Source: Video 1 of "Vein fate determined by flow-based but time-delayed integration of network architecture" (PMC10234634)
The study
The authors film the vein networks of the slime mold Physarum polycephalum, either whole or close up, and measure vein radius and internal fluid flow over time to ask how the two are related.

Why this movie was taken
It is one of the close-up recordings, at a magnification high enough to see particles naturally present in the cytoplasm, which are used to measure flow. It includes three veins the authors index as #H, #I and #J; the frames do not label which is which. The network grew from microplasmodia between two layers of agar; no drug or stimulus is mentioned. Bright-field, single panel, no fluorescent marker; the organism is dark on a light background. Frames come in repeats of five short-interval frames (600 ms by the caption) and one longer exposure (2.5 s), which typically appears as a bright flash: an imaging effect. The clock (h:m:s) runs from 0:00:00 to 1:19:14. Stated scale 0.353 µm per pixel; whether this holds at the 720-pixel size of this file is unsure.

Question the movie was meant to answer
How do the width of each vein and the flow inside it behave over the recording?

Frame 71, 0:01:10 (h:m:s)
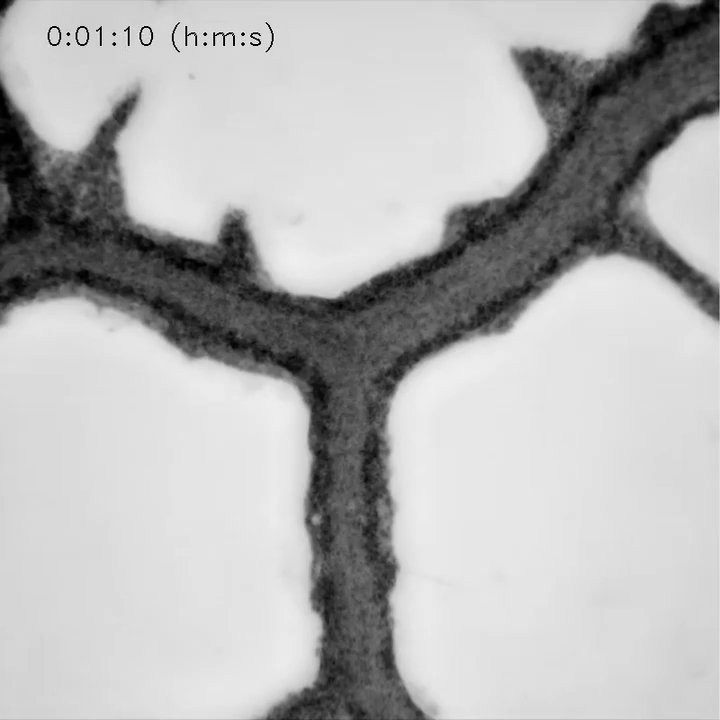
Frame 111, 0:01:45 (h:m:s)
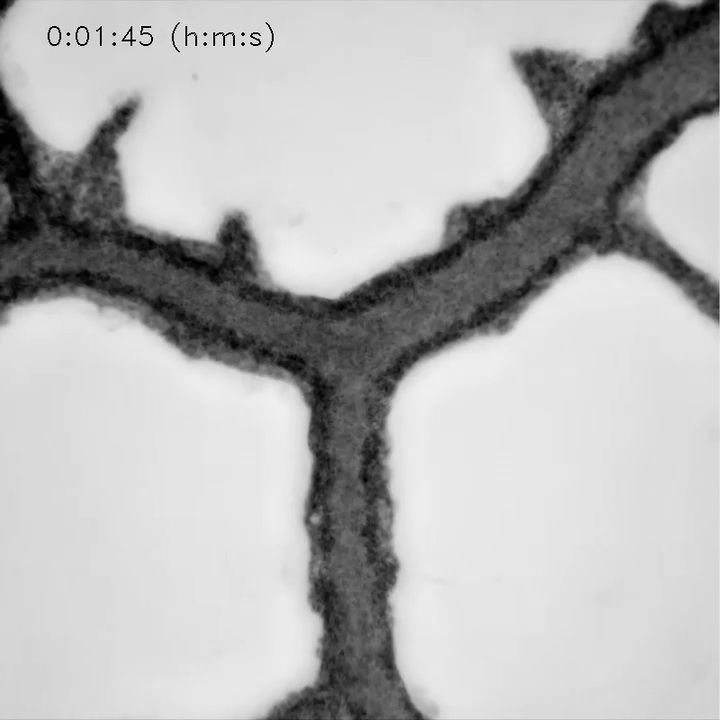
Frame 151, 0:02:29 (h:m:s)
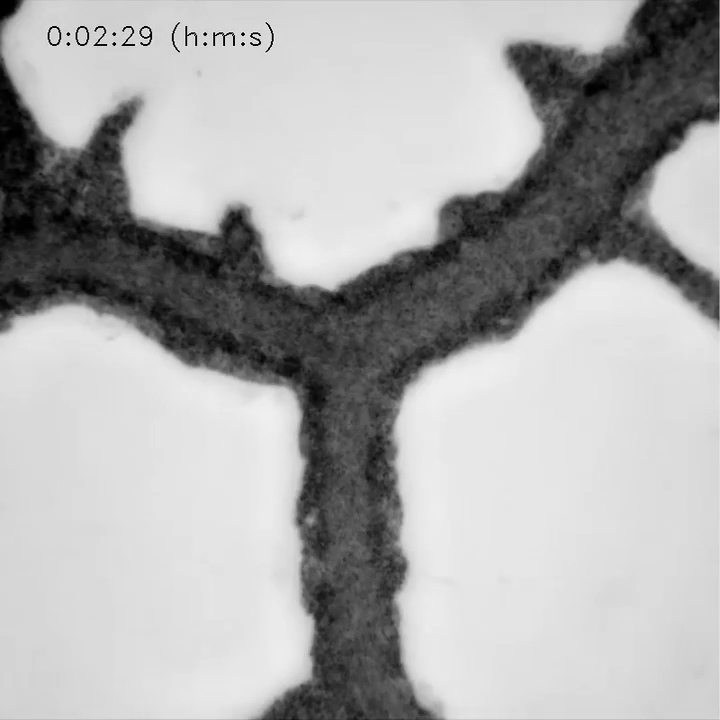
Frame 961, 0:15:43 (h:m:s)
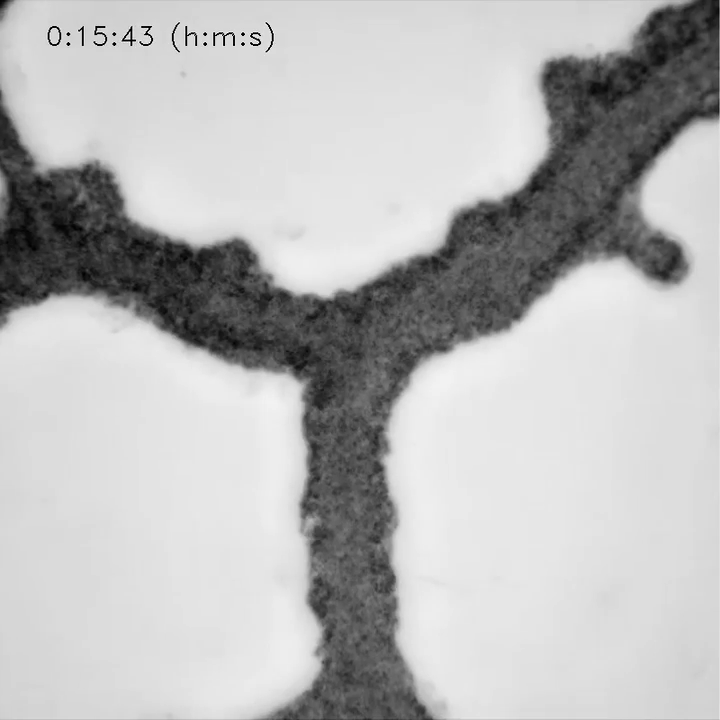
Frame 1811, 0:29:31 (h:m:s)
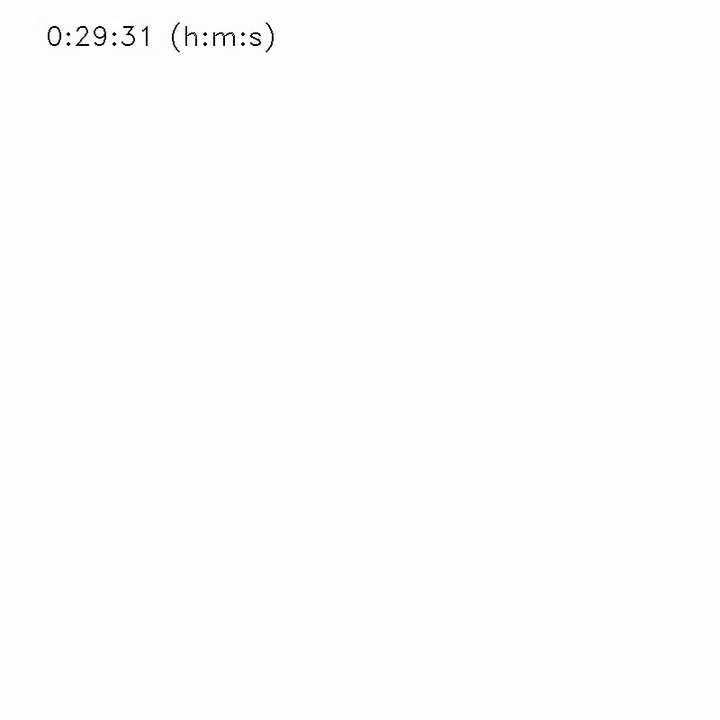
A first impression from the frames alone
Wall and lumen contrast is lost by opposite routes in different veins. Seen: at 0:09:06 the veins have dark wall zones around a pale lumen. In the forked arm, at 0:13:30 to 0:18:04, dark mottled material spans nearly the whole width, so the lumen has darkened. In the stem at 0:13:30 the dark zones have instead faded toward the pale lumen. The forked arm is then clearly darker than the other two veins until about 0:20:26 and pales later. The notes treated this as general fading. Inference: ectoplasm may detach or swell into the lumen, or cytoplasm may pile up there temporarily. Either would change the effective flow radius without changing the outer radius.

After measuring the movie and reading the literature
One slime-mold vein's inner channel darkens, then clears
As three joined slime-mold veins shrink, the dark walls of all three fade, but in only one of them does the pale inner channel first darken, almost entirely when the vein squeezes, and then clear while the vein goes on shrinking.

A Physarum vein is a tube of contractile gel around flowing sol, and the two can interconvert (established). Here three joined veins shrink and vanish. The first reader saw the dark-wall, pale-lumen pattern disappear by lumen darkening in the forked left arm and wall fading in the stem.

What decides the mechanism could not be tested: no velocimetry was possible on the kept images, there is no sol/gel marker, and the texture measure of moving cytoplasm proved unspecific.

Absorbance profiles confirm half the observation. Walls fade in 3 of 3 veins, including the forked arm, so the routes are not opposite. Lumen darkening occurs in 1 of 3: the left mean rises from about 1.24 to 1.41 and then falls below 1, while the right stays flat and the stem drops. Those two veins in the same frames argue against focus or lamp changes.

Phase matching changes the reading. Over seven successive contracted phases the left lumen climbs from 1.13 to 1.49, then falls to 0.92; at full dilation it stays near 1.2-1.4. The rise at contraction holds at 7 of 7 positions along the arm. Images show a pale channel in contraction at frames 91 and 586 and none at 919 and 1072. I favour wall material occluding the contracted lumen and later dispersing (about 0.5).

Several results go against this. Wall absorbance falls throughout, so thickening is not shown. The left moving core narrows only slightly, and the right arm's core dips as much or more without darkening. From frame 496 to 991, 4 of 7 positions, all toward the fork, also darken in dilation, as a pile-up of dark cytoplasm would predict (about 0.27). Slower flow may explain the core result.

The paper plots radius and shear for these veins, not lumen and wall. A joint fit of its radius curves, read by eye, makes the forked arm vein #J, the one of three whose shear dips and rebounds, near the times of darkening and clearing. Fits of single veins were ambiguous. This is a coincidence in one vein, not a tested cause.

None of 4 other movies shows the full pattern; #D shows converging wall bands and #K weak changes. Sol-gel conversion in tubes is known (PMC10667701), so this is at most a new instance. One side result holds in 3 of 3 veins: centre absorbance goes from rising with width to falling with it, though integrated absorbance still follows width. That matters only where centre intensity stands for radius, which was not tested on the paper's network data.

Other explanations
(a) Dark, particle-rich cytoplasm piles up in the lumen, entering from the fork (0.27). For: 4 of 7 positions, all toward the fork, darken at dilation from f496 to f991, and the arm is darkest there. Against: 3 of 7 fall; against f172 only 1 of 7 rises; darkening is strongest when lumen fluid is expelled.
(b) Slower flow only, no change in lumen geometry (0.12). For: left centre correlation rises and falls; the likely match, #J, has a shear minimum. Against: slow flow alone does not change absorbance. It could account for the apparent core narrowing.
(c) Contraction phase and sampling alone (0.07). The stated refuter is partly met, since darkening largely follows contraction. But OD at matched contraction climbs over 7 cycles.
(d) Focus, illumination, saturation (0.04). The 2 other veins in the same frames do not show it and background is stable at 222-227.

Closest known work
Nearest opened: PMC10667701 (passages), which states that the tube is outer gel around inner sol and that these interconvert by sol-gel transformation as the network changes (citing Kamiya 1959). Same process proposed here. Left as new: phase-resolved absorbance of one vanishing vein whose lumen darkens at contraction and later clears, beside two that do not.
PMC10234634 (opened): same recording; outer radius and shear, not lumen against wall.
PMC6478327 (opened, passages): flowing endoplasm in stationary ectoplasm, channels created by pressure-driven flow, endo-ectoplasm transition; different morphotype, no vanishing veins in the passages read.
PMC13635908 (opened, passages): actin in feeding tubes; no lumen remodelling in the passages read.
PMC7810851, PMC11528663, PMC4401649 (lumen collapse in zebrafish pruning): abstracts only.

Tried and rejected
Particle velocimetry: not possible at about 5 s per kept image. First left transect for correlation was off-centre (found), discarded and redone. Flash frames saturated. 'Opposite routes' rejected: wall OD falls in 3 of 3 veins. Mobile-core narrowing as specific evidence for the left arm rejected: small, mostly overlapping in bootstrap, and the right arm dips as well. Fitting veins singly to the paper's curves was ambiguous, with #J fitting right and stem better than left when each had its own time scale; only the joint fit favours left = #J.

